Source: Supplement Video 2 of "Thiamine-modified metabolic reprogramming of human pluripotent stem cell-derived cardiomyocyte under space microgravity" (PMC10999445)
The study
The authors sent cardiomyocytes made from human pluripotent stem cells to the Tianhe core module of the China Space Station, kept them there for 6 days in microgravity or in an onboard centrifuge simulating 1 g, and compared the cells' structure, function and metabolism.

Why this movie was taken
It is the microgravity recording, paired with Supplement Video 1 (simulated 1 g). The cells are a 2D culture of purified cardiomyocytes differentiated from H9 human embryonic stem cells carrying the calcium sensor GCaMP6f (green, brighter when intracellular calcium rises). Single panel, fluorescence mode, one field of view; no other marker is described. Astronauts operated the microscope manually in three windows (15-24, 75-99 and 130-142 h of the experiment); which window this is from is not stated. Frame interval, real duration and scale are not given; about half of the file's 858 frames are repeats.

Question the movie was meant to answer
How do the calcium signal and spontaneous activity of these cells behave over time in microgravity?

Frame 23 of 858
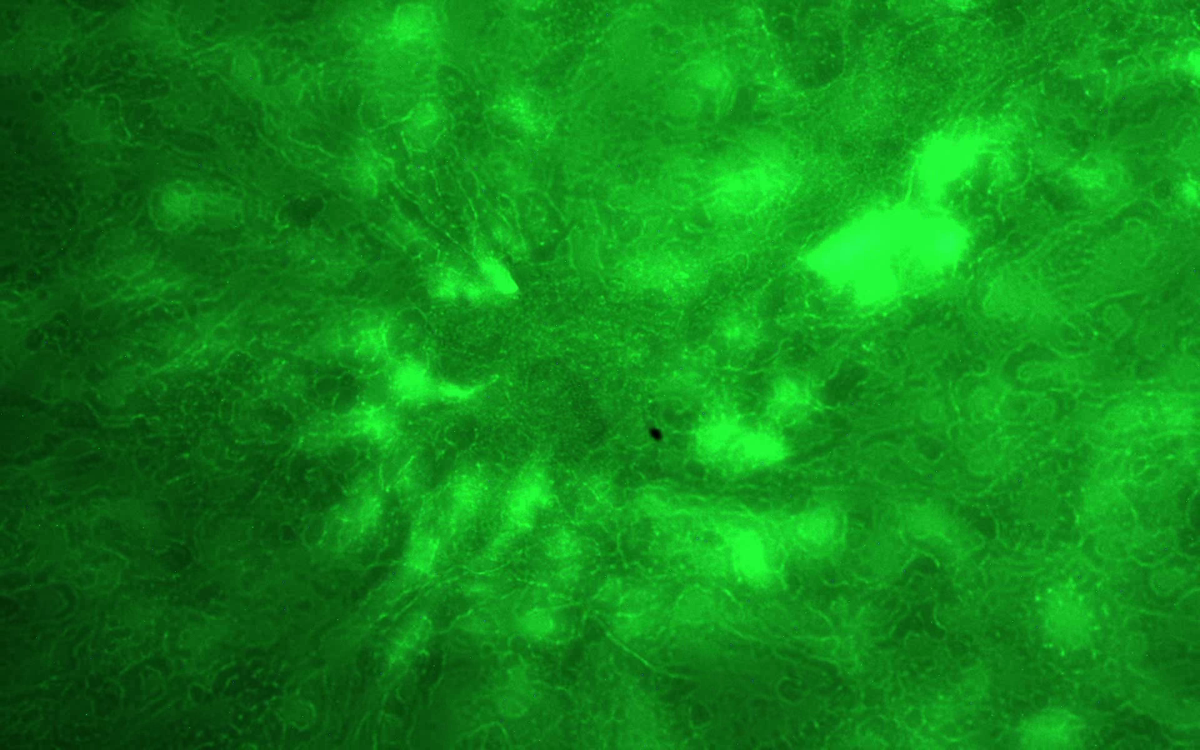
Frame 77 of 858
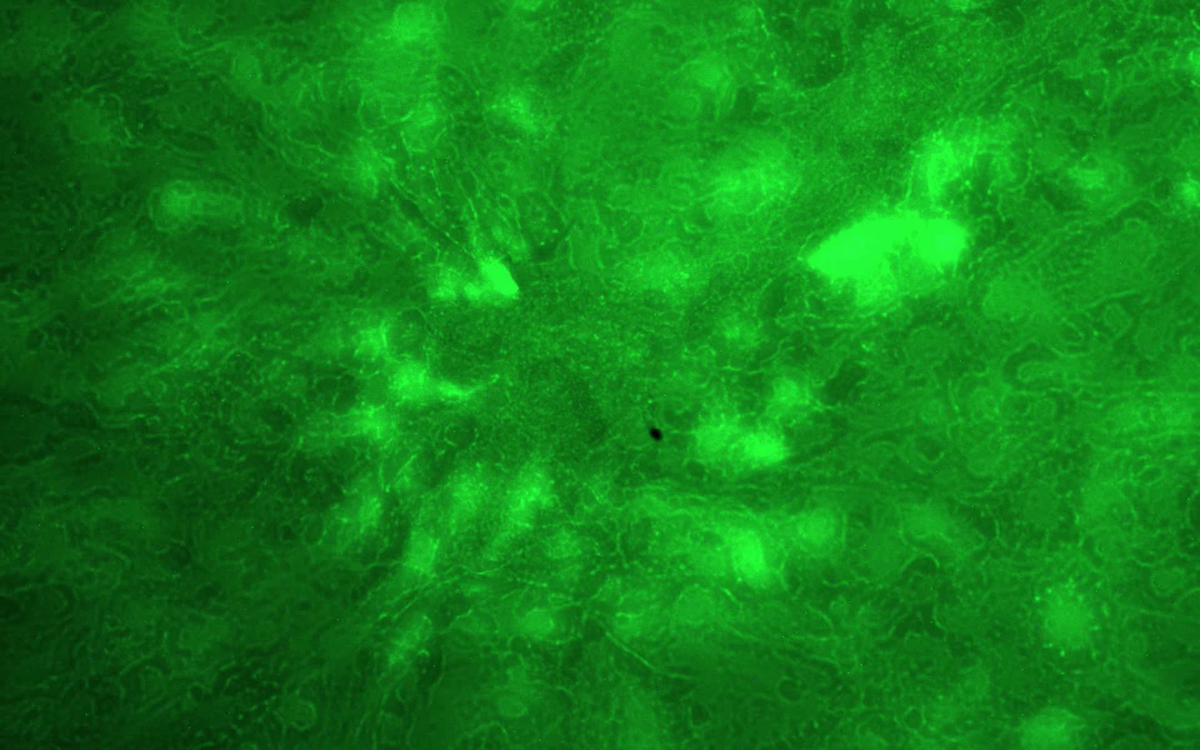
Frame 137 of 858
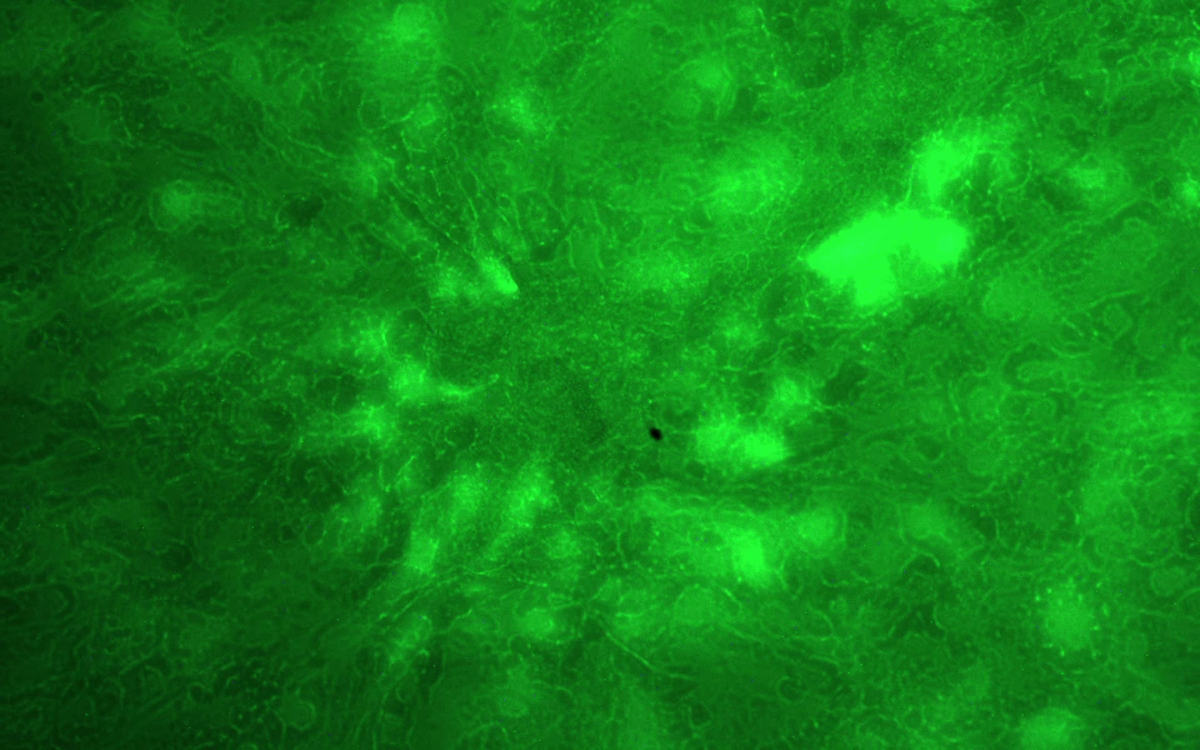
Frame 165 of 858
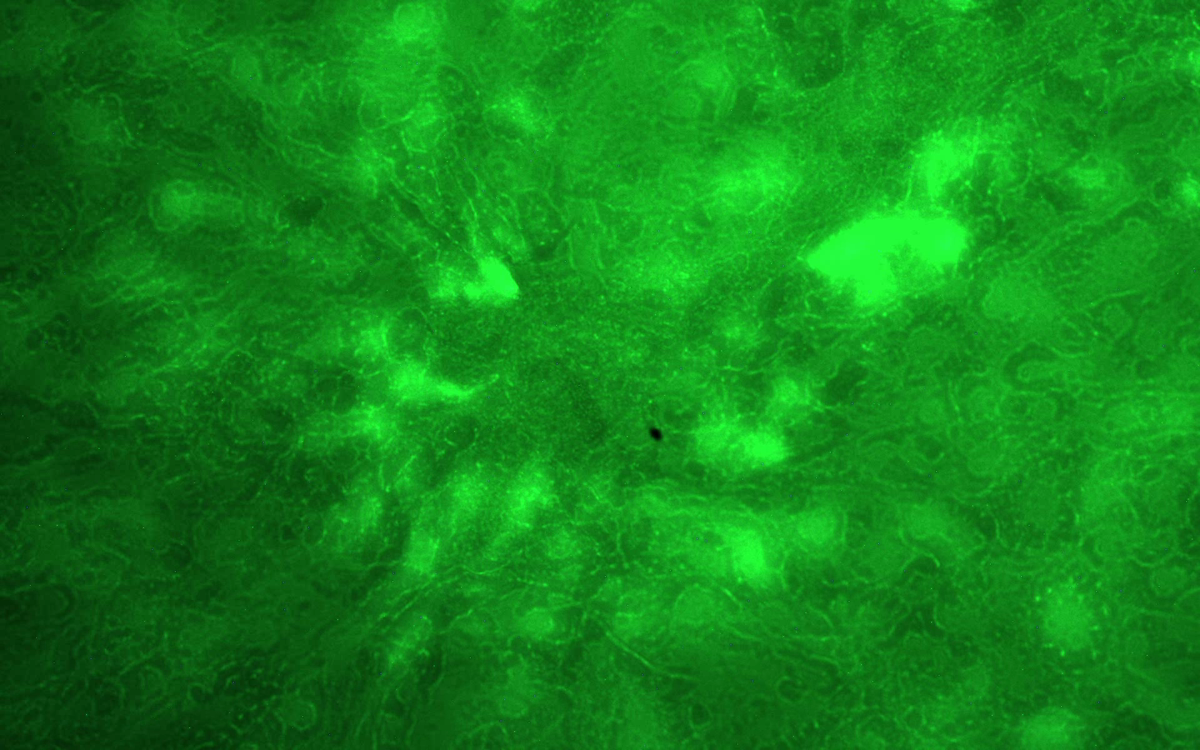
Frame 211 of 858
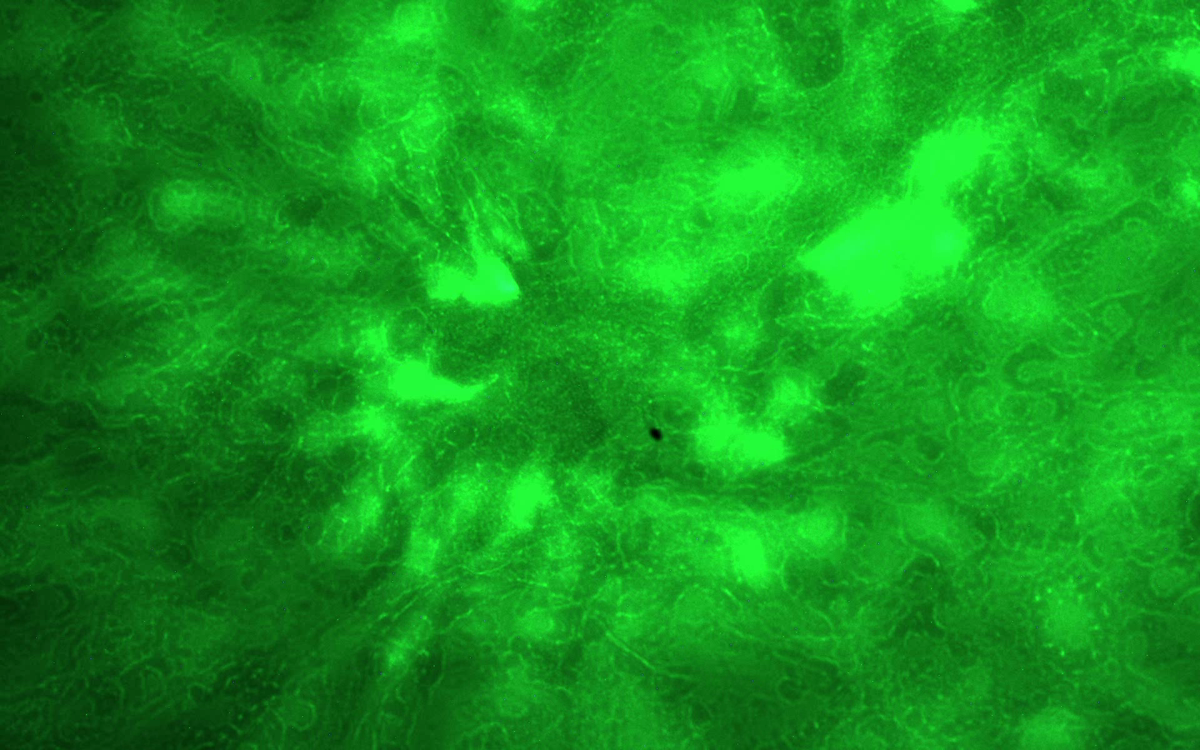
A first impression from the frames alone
Every beat examined crosses the field in the same direction, with a lag that is a sizeable part of the cycle. The wedge side flares while the tissue around the large cluster is still flat or dimming (frames 77, 165, 295, 383, 493, 821), and the cluster side catches up about one new image later. The earlier analysis puts the lag at roughly 1.5-2 frames, or 8% of a cycle, with a smooth gradient. Cardiac monolayers usually conduct within a small part of a beat, so this may mean slow coupled spread, which would matter for a microgravity culture. Speed cannot be given without scale and frame interval. Wedge and cluster share nearly the same image rows, so row-by-row camera readout would not easily create the lag, but column-wise readout or a rotated sensor could.

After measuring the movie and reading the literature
Each heartbeat crosses the field as slow wave
In the microgravity movie all 39 heartbeats sweep across the cells from upper left to lower right in about 70 milliseconds (roughly 1 cm per second); the one 1 g control movie shows 40 of 40 beats crossing about as slowly in nearly the opposite direction, so this looks like ordinary slow conduction of immature heart cells, not a camera artefact or a shown effect of weightlessness.

First, what could not be tested: pacing from the other side, gap-junction block and a voltage dye are needed to prove cell-to-cell conduction, and none is available. The cause below is inferred; the order of activation is seen.

A sheet of heart muscle cells beats together because excitation passes from cell to cell. The first reader saw one side of this culture light up first and asked whether that was slow spread or a camera delay.

The delay is real. At frame 77 the upper left is rising while the lower right is still falling. The upper left leads in 39 of 39 beats. Folding the beats, without repeated frames or saturated areas, gives a nearly planar lag of 8.3% of a cycle, steady through the movie and equal at 20, 50 and 80% of each area's rise; synthetic controls behave. This is about 1.8 file frames, as the reader said, but less than one recorded frame.

The 1 g movie answers the camera question. In 40 of 40 beats the order is reversed, with the dust speck at the same place. The two lag maps correlate at -0.75 and share almost no common delay. A camera-fixed delay cannot do this.

Scale can be recovered: Figure 1c shows these fields with a 100 um bar and Figure 1f gives about 71 and 78 beats per minute. Both movies then give a recording interval of 82 ms, though the agreement is not independent if these movies fed Figure 1f. Apparent speed is 1.07 cm/s in microgravity and 1.26 at 1 g. Figure 1g's time arrow disagrees with Figure 1f, so absolute speeds carry a caveat.

Several measurements limit this. Speed varies by region, 0.91-1.15 and 1.02-1.97 cm/s; the 1 g movie alone drifts from 1.40 to 1.20 between thirds; the decay phase fits a plane poorly, R2 0.16 and 0.41. The difference between conditions is therefore not evidence for a gravity effect.

Is it unusual? It is slow but known: a human embryonic stem cell cardiomyocyte control conducts at 1 cm/s. Others report 3.5 to 12, about 5, and 13 to 20 cm/s in other assays, so this sits at the slow end.

The source paper gives rate, amplitude and decay but, in what I read, no propagation. The observation stands; a tissue wave is about 95% likely, ordinary coupled conduction about 87%; special relevance to microgravity is not supported.

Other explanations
1. Camera readout, by row or column: would be the same in both fields. Maps correlate -0.75, common plane about zero. Under 3% as main cause. A small readout share cannot be excluded from two movies.
2. Video re-encoding or repeated frames: lag survives removing them. Under 2%.
3. Rise shape, saturation, vignetting: same slope at 20/50/80%; saturated blocks excluded; the dim left edge is early in microgravity, late at 1 g; bright and dim halves both show the wave in each movie. Under 3%. Brightness does matter for 1 g speed (1.63 bright, 1.14 dim).
4. Several pacemakers at fixed phase, or mechanical or diffusive calcium spread between cells: not tested directly. Hard to fit with one smooth front in 39/39 beats; about 5%.
5. Microgravity slows conduction: 1.07 against 1.26 cm/s. One field each, sub-region ranges overlap, wavefront geometry and time window unknown, rates are group means. Not testable; about 7%.

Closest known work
Nearest: PMC4370601 (opened by keyword), hESC-CM layers, calcium line scans, control conduction 1 cm/s. Same kind of cell, signal and speed; differs in slower beat (0.2 Hz), ground culture and a plasticizer question.
PMC5339708 (opened by keyword): hESC-CM monolayers on electrode arrays, 3.5 cm/s at day 18 to 12 cm/s at day 28; slow and immature, but faster than here.
PMC9031673 (opened by keyword): review, about 5 cm/s in stem-cell-derived against 35 cm/s in neonatal cells.
PMC10813327 (opened by keyword): hPSC-CM 13-16 cm/s. PMC5570338 (opened by keyword): 19-20 cm/s, optically paced.
PMC12467004 (microgravity review, opened by keyword): one connexin-43 hit, none for conduction or propagation. PMC10817987 (simulated microgravity, opened by keyword): no match.
Left as new: only that such a wave can be read from two in-orbit recordings. I found no in-orbit conduction measurement, in a search limited to PMC titles and abstracts.

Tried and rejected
- Per-beat plane slope on raw kept frames: size alternates with sampling phase (0.58, SD 0.24). Used for direction only.
- First-harmonic phase map: affected by decay shape and saturation (plane R2 0.50 against 0.76 for the second harmonic).
- Half-decay map: patchy (R2 0.16 and 0.41); not used for speed, and it does not support the plane.
- Sub-region refits: keep rightward or leftward direction but change speed, most in the 1 g movie. This weakens any comparison of the two speeds.
- 1 g thirds: 1.40, 1.21, 1.20 cm/s, so a 15% difference is also seen within one movie.
- A check crashed and was rerun as; the per-level CV column in a check is in mm/s.
- File frame rate not readable.

